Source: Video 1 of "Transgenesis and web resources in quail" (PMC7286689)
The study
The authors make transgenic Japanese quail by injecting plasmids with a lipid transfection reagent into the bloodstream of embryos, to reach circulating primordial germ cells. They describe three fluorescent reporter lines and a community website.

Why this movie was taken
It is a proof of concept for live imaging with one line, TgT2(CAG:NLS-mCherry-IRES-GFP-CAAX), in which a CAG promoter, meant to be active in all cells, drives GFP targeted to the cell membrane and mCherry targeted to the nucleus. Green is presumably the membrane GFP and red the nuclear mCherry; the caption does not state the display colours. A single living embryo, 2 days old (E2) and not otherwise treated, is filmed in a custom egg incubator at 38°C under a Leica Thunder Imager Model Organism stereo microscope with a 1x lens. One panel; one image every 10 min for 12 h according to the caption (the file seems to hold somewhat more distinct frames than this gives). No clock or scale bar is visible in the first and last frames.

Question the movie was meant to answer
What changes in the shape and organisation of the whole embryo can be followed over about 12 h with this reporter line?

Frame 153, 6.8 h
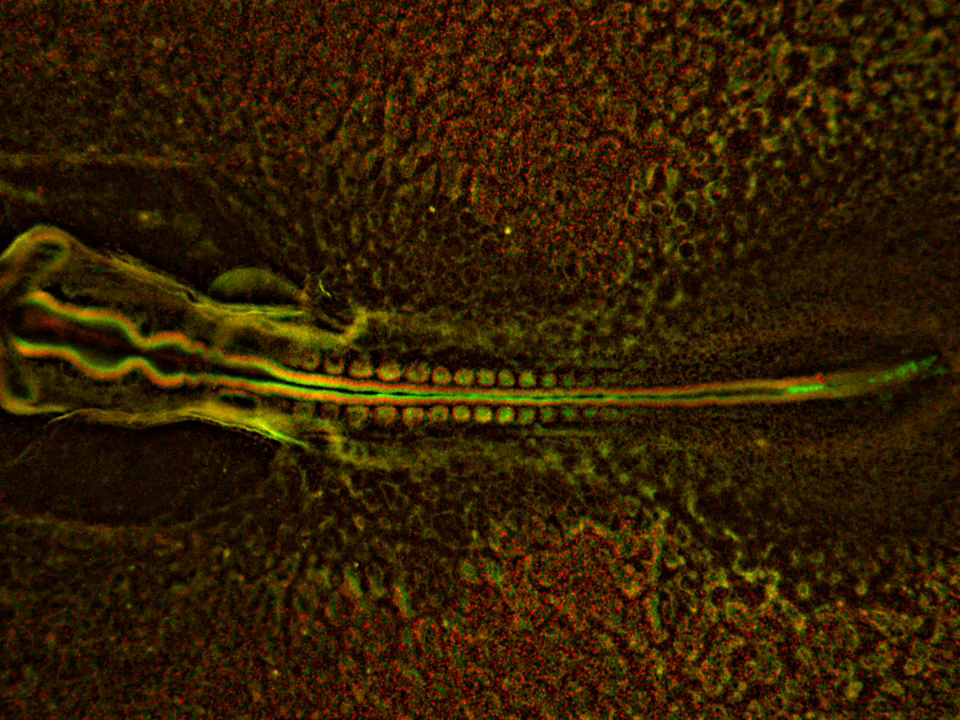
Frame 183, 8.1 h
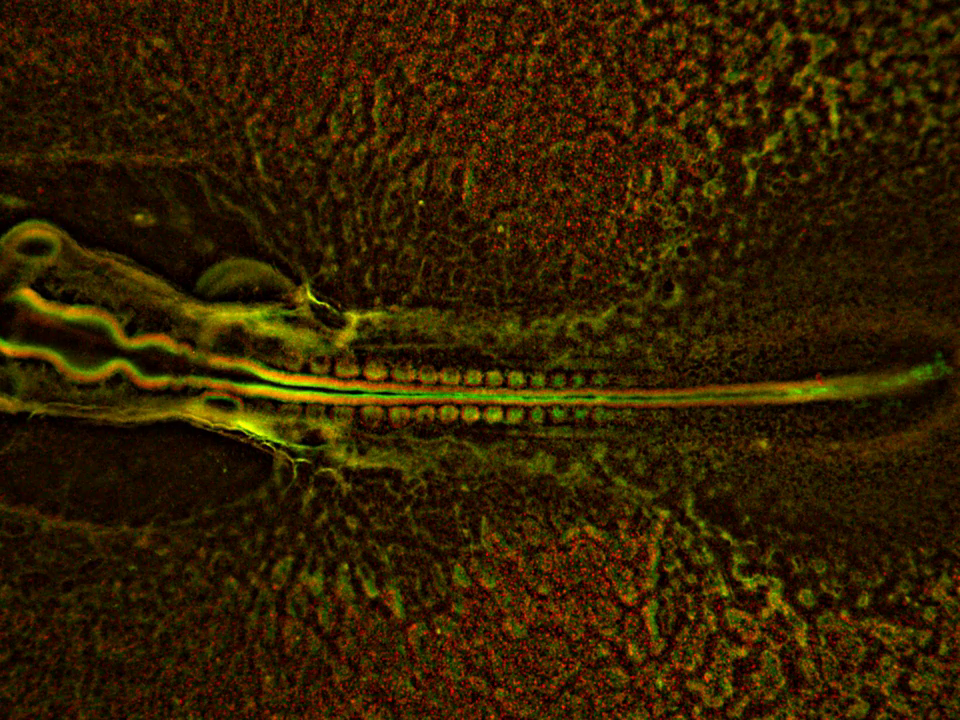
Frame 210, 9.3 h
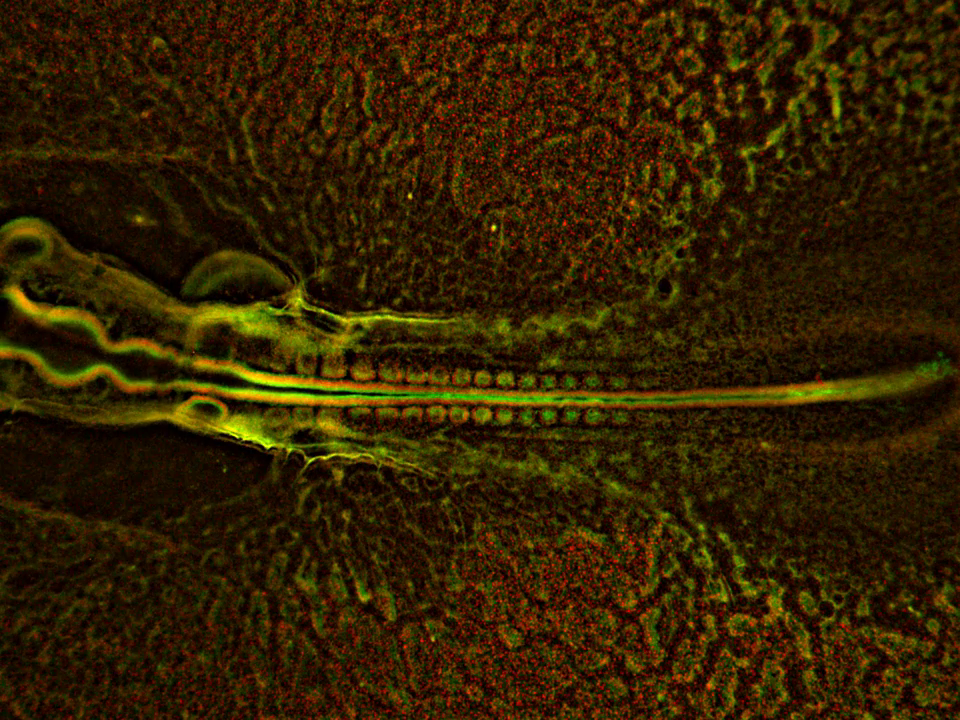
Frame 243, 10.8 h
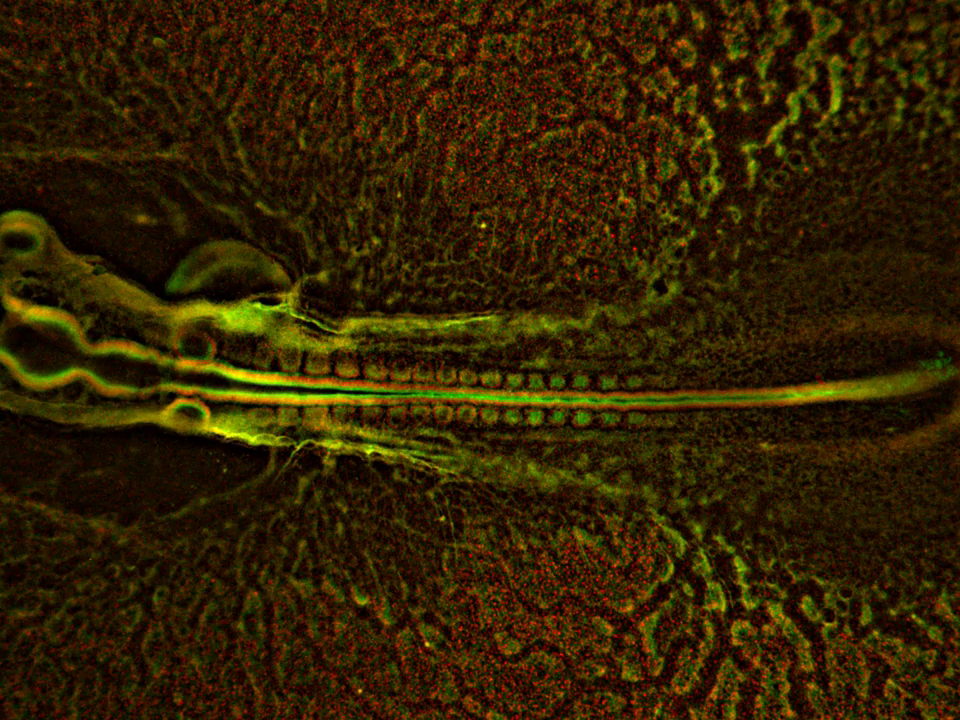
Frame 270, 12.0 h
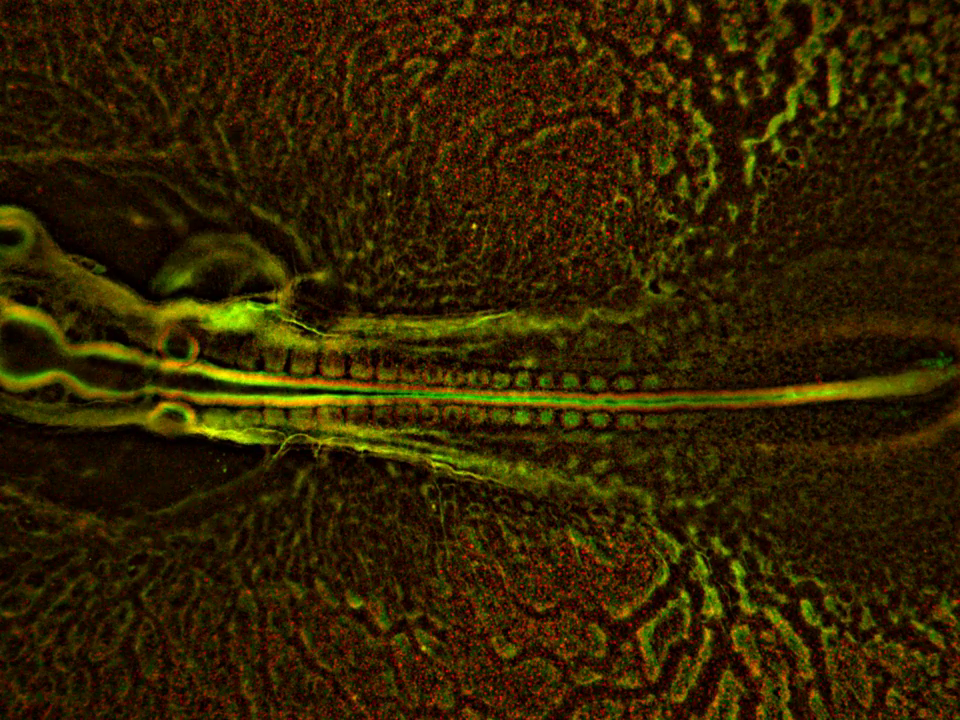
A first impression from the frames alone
Membrane GFP and nuclear mCherry images of the heart wall stop matching, consistent with beating caught by sequential channels. Frames show the dome as a nearly uniform cap until about 8.6 h. After that its GFP and mCherry arcs become displaced relative to each other, and the displacement changes between images, while the neural walls alongside keep a steady order of markers. Avian hearts are known to start contracting at around this stage. Inference: a moving wall is recorded at two phases by channels exposed one after the other, so channel mismatch could act as an accidental motion detector in a movie far too slow to follow a beat. Fixed tissue layers with different marker ratios are the main alternative.

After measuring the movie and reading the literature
Colour flicker points to a beating heart
In a slow two-colour movie of one quail embryo, the green and red pictures of the heart wall start disagreeing from image to image when about 15 somite pairs are visible, while neighbouring tissue stays steady, as expected if the wall beats and the two colours are exposed at different moments.

No decisive test of cause was possible: there is no fast film, no arrested heart, no channel log, and only one embryo. What follows is a confirmed observation with a likely, inferred cause.

An embryonic heart beats far faster than one picture every 8-10 min (established knowledge), so this movie should say nothing about beating. The first reader proposed an accident: if green and red are exposed in turn, a moving wall is caught in two positions.

The file contains 91 distinct images. In later ones the dome to the right of the hindbrain, very probably the looping heart, has two arcs whose colours trade places: green inside at u79 and u86, outside at u77 and u80. The green-red difference exceeds its baseline by 3 SD in 20 of 23 images from u68, and in 3 of 27 before; those three, u41-43, are when the dim dome has just emerged. Of 144 patches covering the field, one shows a clear rise, and it lies on the dome. In one sector the offset swings from -4.1 to +3.4 px, while the neural wall holds its own to 0.07 px SD.

The most telling test is independence. Before onset, small changes of the dome in green and red agree (correlation 0.36). From u68 they agree no better than shuffled pairs (0.016), while the neural wall agrees at 0.41. The result does not depend on where the dome centre is placed, though the right-hand sector keeps a little agreement (0.12), and one patch away from the dome also loses some, without extra mismatch. Fixed layers would keep one sign; held-out images show both, 7 and 6. Growth, or simultaneous capture, would move both colours together. Image copies are nearly identical, so decoding is not the source.

The mismatch passes 3 SD at u67-69, nominally 8.9-9.2 h, with about 15 somite pairs visible. A review puts avian beating at 10-15 somites, so the timing is ordinary. This marks detectable motion, not the first contraction, and neither rhythm nor rate can be recovered.

The paper mentions heart formation here but not beating or mismatch, nor channel order. Misregistration of a moving heart between exposures is known, as is the onset of beating. What remains is a new instance: a caution against reading heart-wall colour layers in such movies as anatomy, and a possible retrospective motion detector, so far shown in one movie.

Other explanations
1. FIXED LAYERS with different GFP:mCherry ratios (0.03 as main cause). For: neural wall and somites show fixed marker order; the dome has two arcs. Against: both signs occur, 7 and 6 of 23 held-out images beyond 3 SD. Layers may set the average pattern.

2. NON-RHYTHMIC LOCAL MOTION such as irregular twitches (0.04). Not separable from beating at 8-10 min per image.

3. STAGE, FOCUS OR REGISTRATION ERROR (0.02). Against: neural-wall offset SD 0.066 px, and 143 of 144 patches lack the rise. A focus wobble at the dome's depth only is not strictly excluded.

4. VIDEO COMPRESSION (0.01). Against: copies agree to 0.024 grey levels; the effect follows one structure and starts mid-movie.

5. GROWTH OR LOOPING between images (0.02). Against: it would move both colours together; correlation is 0.016. It may explain the early u41-43 signal.

6. SIMULTANEOUS CAPTURE of a beating heart (included above). Against: colours should then change together.

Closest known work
PMC7151090 (passages opened), nearest for the biology: avian beating at HH10/HH11 (10-15 somites), and heartbeat complicates time-lapse imaging after HH10. Passages read do not mention disagreement between colours.

PMC4263077 (passages opened), nearest for the principle: a timing error times velocity gives a position error, so images that should be identical misregister in a beating heart. It treats gating and image slices, not accidental colour pairs.

PMC4285868 (passages opened): image differencing detects contraction in mouse embryos; no colour mismatch in the passages read.

PMC7720908 (passages opened): deliberate colour-coded illumination of beating zebrafish hearts.

PMC2939056 (passages opened): quail vascular time-lapse; nothing on this in the passages.

PMC5875465 (abstract only): two-exposure dual-energy chest radiographs misregister with cardiac motion, depending on phase and interval.

Left as new: only the retrospective use of colour decorrelation in a slow quail movie.

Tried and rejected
First crops missed the dome; corrected in a check. A fixed-pixel analysis suggested negative green-red correlation late (-0.25 to -0.29), hence a preferred phase lag; following the dome gives 0.016, and mode correlation is -0.04 (p 0.42). No delay or beat rate is claimed. Early signal at u41-43 exceeds threshold, but the dome is dim and just emerging and its green-red correlation is normal (0.33); not claimed as beating. The main-mode scores of a check used a mode learned on the late images, which favours them; the held-out version gives 13 of 23. Video 2 failed as a control.

